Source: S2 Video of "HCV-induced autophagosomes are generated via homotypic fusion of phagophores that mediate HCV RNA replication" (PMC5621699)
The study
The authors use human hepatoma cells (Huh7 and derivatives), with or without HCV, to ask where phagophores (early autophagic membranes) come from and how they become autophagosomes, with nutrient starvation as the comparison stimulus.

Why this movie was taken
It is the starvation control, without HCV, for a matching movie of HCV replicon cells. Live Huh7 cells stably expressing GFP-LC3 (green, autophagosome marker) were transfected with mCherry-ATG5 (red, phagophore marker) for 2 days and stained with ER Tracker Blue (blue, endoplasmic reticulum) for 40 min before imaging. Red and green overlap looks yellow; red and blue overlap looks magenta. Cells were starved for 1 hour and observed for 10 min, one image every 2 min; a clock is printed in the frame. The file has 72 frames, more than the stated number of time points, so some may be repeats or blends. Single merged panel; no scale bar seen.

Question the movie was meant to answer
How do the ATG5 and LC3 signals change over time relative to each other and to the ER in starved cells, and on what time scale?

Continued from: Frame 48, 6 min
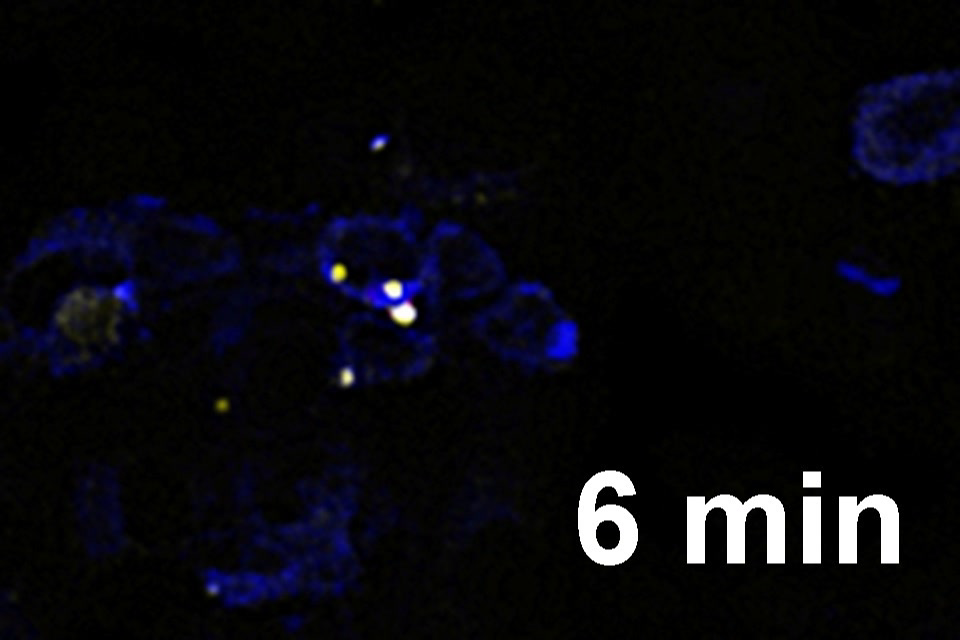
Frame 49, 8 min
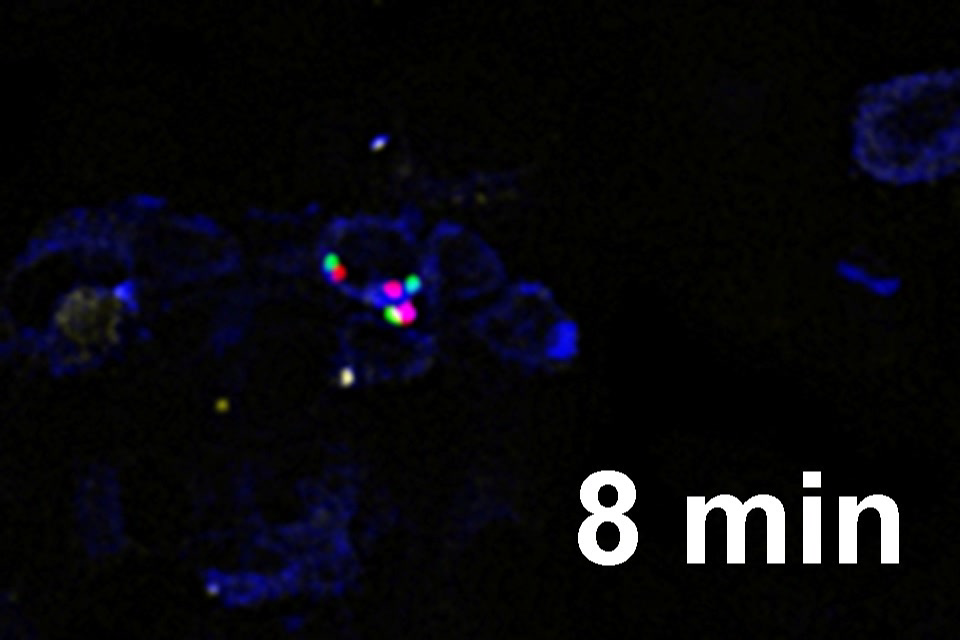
The LC3-positive structures are now parting from their ATG5 foci, which fits autophagosomes separating from the sites where they formed. ATG5 keeps its place and shape at all three sites, while the LC3 centre lies about one focus-width away at the dense patch, two thirds at the rim and less than half at the large focus. Separation is complete at the patch, the rim pair still touch, and the large pair share a broad strip. The three shifts point in different directions, so channel misalignment is unlikely.

I expected ATG5 to fade from a stationary LC3 structure; instead ATG5 persists and LC3 moves off. LC3 signal also falls, by over 40% at the large site and about 30% at the patch, but hardly at the rim. Part of the LC3 may have been cleaved from the membrane or moved out of focus, or the departing structure may be only part of what formed. The rim site went from mostly ATG5 to separated LC3 in about 6 minutes (2 to 8 min). LC3 still overlaps ER signal at all three sites, so release from the ER itself is not shown. Neither is closure, and LC3 vesicles that docked and then left remain possible.

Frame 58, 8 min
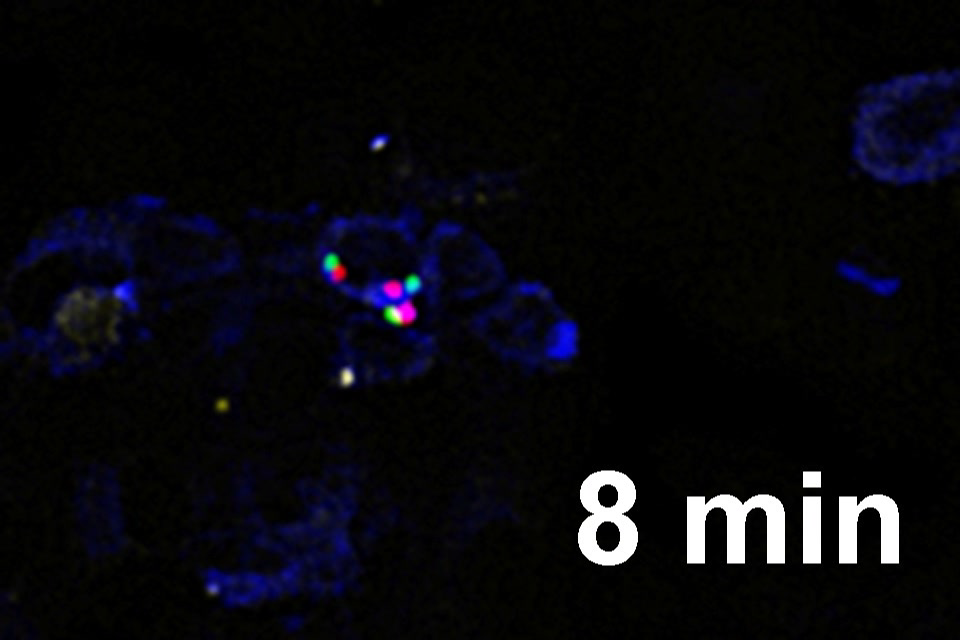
The cells take no further step in autophagosome formation here: the clock still reads 8 min and the ATG5, LC3 and ER signals are unchanged, so the gaps between LC3 and ATG5 cannot be read as stable for any measured time.

The held view does show that the three sites part differently with respect to the ER. ATG5 stays on ER-positive membrane at the dense patch and the large focus, and about half of the departing LC3 at the large focus lies outside clear ER signal. At the patch most of the LC3 still overlaps ER. At the rim, LC3 overlaps ER more than ATG5 does, so LC3 has shifted along or onto the ER rim. A single picture of autophagosomes leaving ATG5 behind on the ER therefore does not fit all three sites. At the rim and patch, LC3 membranes may still be tethered to ER, or carry a piece of it as cargo. If LC3 is leaving, the gaps should widen at 10 min; if it only shifted locally, the markers could overlap again.

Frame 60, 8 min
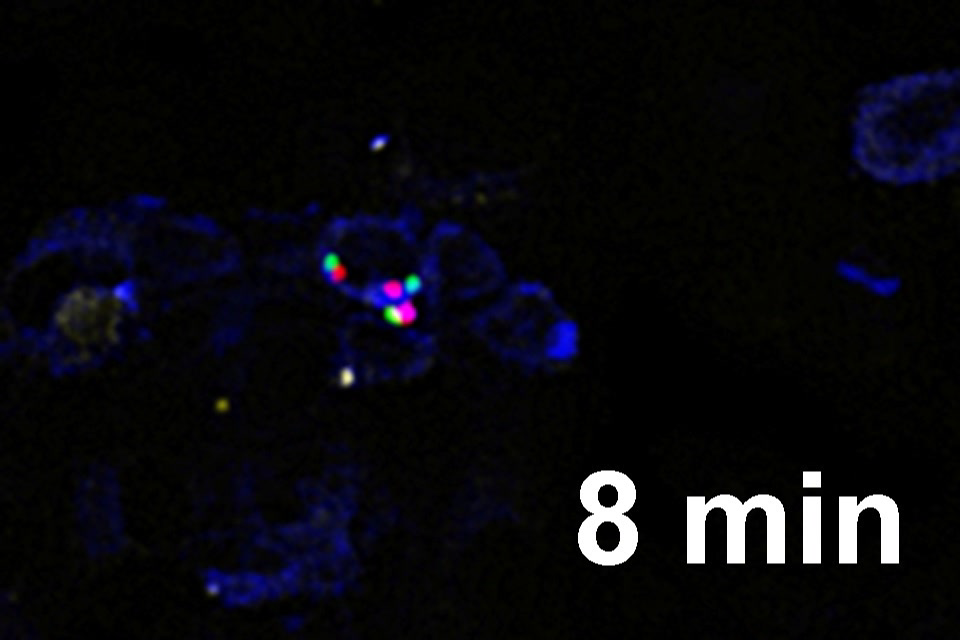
The cells take no further step in autophagosome formation here. The clock still reads 8 min and the ATG5, LC3 and ER signals are unchanged, so this is the same time point and says nothing about how long LC3 stays apart from ATG5.

The held view adds one detail at the large focus: the strip still shared by LC3 and ATG5 also carries ER signal, while the far side of the LC3 structure has little of either. This strip could be the last contact between a departing autophagosome and its ER-associated ATG5 site, though blur between two touching structures would look similar.

The isolated dot without ER signal keeps both markers at 8 min, but it belongs to surroundings that repeat the same picture, grain included. Whether separation of LC3 from ATG5 is confined to the three sites or would also be seen elsewhere in these cells is therefore not answered.

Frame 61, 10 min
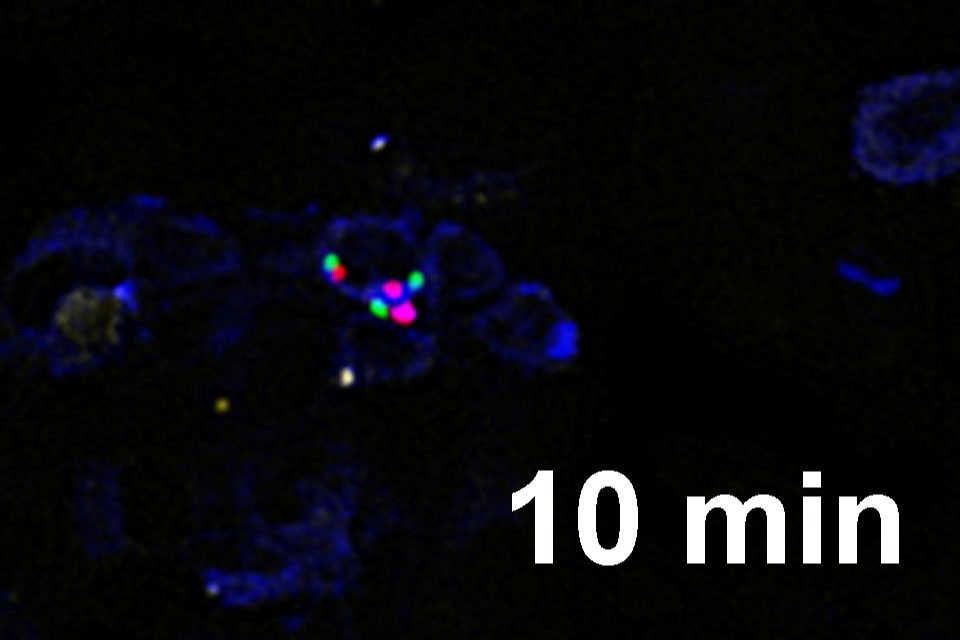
The LC3 structures are moving farther from their ATG5 foci at two of the three sites, as expected if autophagosomes are leaving ATG5-bearing membrane that stays on the ER. The large site moves most: LC3 travels farther than it did in the previous step, the shared strip goes and a narrow gap opens, so it went from nearly full overlap to clear separation in about 4 minutes (6 to 10 min), ending about one focus-width away. LC3 at the dense patch has moved slightly outward and overlaps less ER signal. The rim pair still touch, unchanged since 8 min, so release there is slower or stalled.

ATG5 remains strong and ER-associated at the patch and large focus, perhaps available for another phagophore. The LC3 structure from the large focus overlaps ER over about half its area, much as at 8 min, but the ER it touches is now the dense patch rather than that at its old ATG5 focus. It has left ATG5, but not clearly the ER. LC3 signal holds steady at all three sites, so no further LC3 is lost in this step. Closure is still unproven, and independent LC3 vesicles passing by remain possible.

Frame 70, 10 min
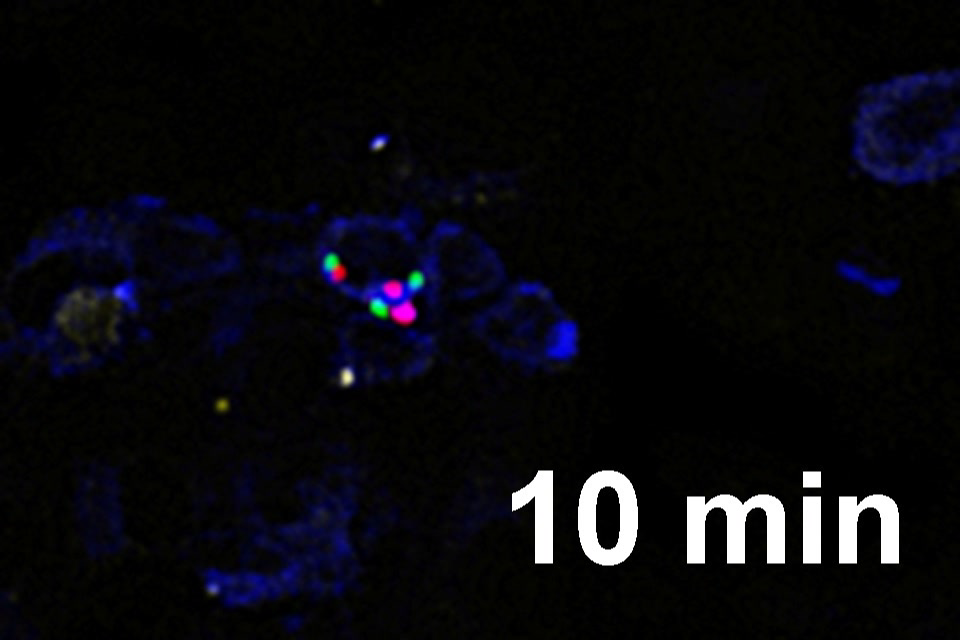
The cells take no further step in autophagosome formation here. The clock still reads 10 min and the ATG5, LC3 and ER signals are unchanged, so the wider gaps cannot be read as a stable final state.

The held view shows that all three departed LC3 structures still overlap ER signal over part of their area, with the rest free of it. They could be autophagosomes that have left their ATG5 sites but remain tethered to ER, although blur between close neighbours would look similar. No LC3 has reappeared on the ATG5 foci left behind, so their reuse for another phagophore remains a guess.

Across the real time points, LC3 joined ATG5 by 4 to 6 min and parted from it by 8 to 10 min. This supports one pass of LC3 on and off ATG5 within several minutes in starved cells without HCV, close to the 200 to 450 seconds that omegasomes last in other starved human cells (PMC10329651). It rests on three neighbouring sites, with closure and release from the ER unproven. The unchanged puncta elsewhere say little about how common it is, because their part of the picture repeats at every time point.

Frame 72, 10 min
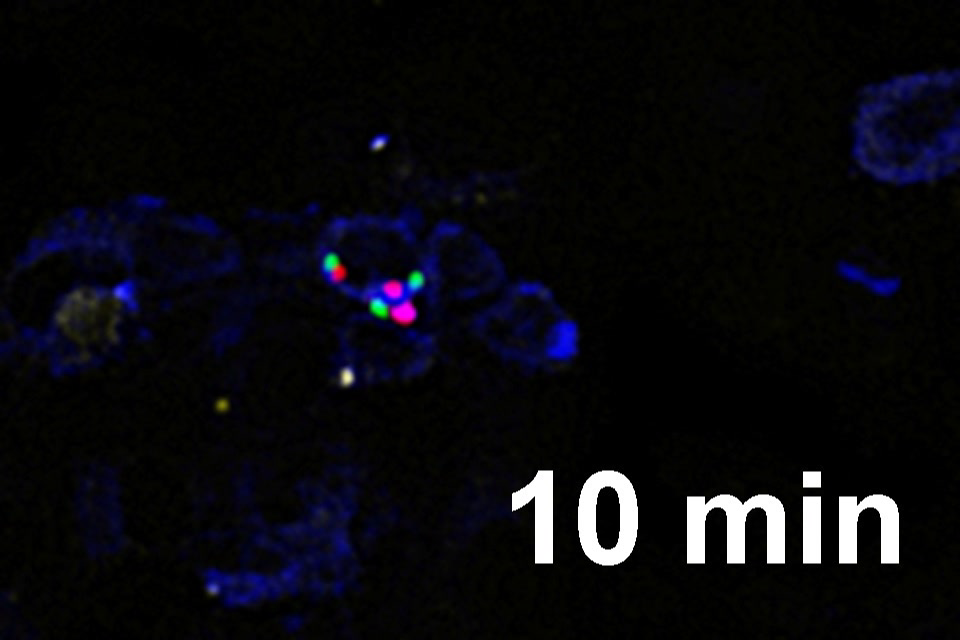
The cells take no further step in autophagosome formation here. The clock still reads 10 min and the ATG5, LC3 and ER signals are unchanged, so the movie ends with LC3 structures beside, but no longer on, their ATG5 foci.

ATG5 remains in bright, compact foci after LC3 has parted; at the rim, where saturation is slight, its signal has not measurably dropped since 2 min. In other starved cells, ATG5 disappears from LC3-positive membranes around closure, before mature-autophagosome markers arrive (PMC11152571), so these foci are probably either ATG5-bearing membrane left behind or overexpressed mCherry-ATG5 that disperses slowly. Two of them lie on ER signal, while the rim focus overlaps it only in part, so a lasting ER platform is not shown at every site. With 2 minutes between images, that each departing LC3 structure is the one that formed on its ATG5 focus also remains an inference.

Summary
In starved cells generally, ATG12–ATG5–ATG16L1 marks the growing phagophore and directs LC3 lipidation there; ATG5 then leaves around closure. Here, three neighbouring ER-associated sites in the central cells changed. At 0 min the large site had ATG5 with LC3 over a quarter of it, the rim site a small ATG5 dot beside a faint LC3 crescent, and the dense-patch site a small punctum with both markers slightly offset. By 2 min ATG5 had risen about fivefold at the rim and modestly at the patch, while LC3 rose at the large site. At 4 min LC3 covered about three quarters of the ATG5 at each site, the patch having gained strongly in both markers, and at 6 min almost all of it. At 8 min LC3 lay beside ATG5, with a shared strip remaining at the large site, and had lost about 40% of its signal there and 30% at the patch. By 10 min that strip had gone and the patch pair were slightly farther apart, while the rim pair still touched. Once each ATG5 focus had formed, it stayed bright and in place. LC3-positive autophagosomes probably left ATG5-bearing membrane behind, but closure was not shown.

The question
The movie answers this partly. LC3 joins ATG5 and then parts from it within minutes. The rim site shows the order best: mostly ATG5 at 2 min, full overlap at 6 min, separate markers at 8 min. The large site goes from near-complete overlap at 6 min to separation at 10 min. In the companion movie of HCV replicon cells, LC3 overlaps ATG5 fully at 16 to 24 min and is largely separate only at 40 min, so the same order runs several times slower there, with coarser sampling. Two ATG5 foci stay on ER signal and the rim focus partly overlaps it; the separated LC3 structures still partly overlap ER, so departure from the ER is not established.

One limit is serious. Outside the three sites, the ER, the other puncta and even the background grain repeat the same picture at every time point, which separately recorded images of live cells should not do; in the HCV movie they change at each step. The unchanged surroundings therefore cannot serve as a control for focus or alignment, or show that other sites were quiet, and the apparently fixed ER is not evidence that the ER was still. Three sites, 2-minute sampling, no scale bar and possible movement in depth also prevent precise rates or proof that each LC3 structure formed on its ATG5 focus.

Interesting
1. ATG5 stays compact after LC3 parts. It could mark membrane that can seed another phagophore, or slowly dispersing overexpressed protein. The persistence is clear in the frames; reuse is a guess. Tagging endogenous ATG5, with FRAP and longer imaging, would test it.

2. Three adjacent sites start differently, yet reach full overlap together at 6 min and begin to part together by 8 min. They could share a local starvation signal or an ER domain, but coincidence or a common imaging effect is possible. I am moderately sure of the timing and unsure of the cause. The original unprocessed channels, and faster 3D imaging of many cells with a PI3P or ULK1-complex reporter, would test it.

3. LC3 leaves at different paces: about one focus-width by 8 min at the patch, steadily over both steps at the large site, and a short shift that then stops at the rim. LC3 signal falls at the patch and large sites as it leaves. This could be release with LC3 stripped from the outer membrane by ATG4, movement out of focus, or only part of the membrane departing. Confidence is low. Imaging every few seconds, a closure reporter, ATG4 inhibition and correlative electron microscopy could separate these.

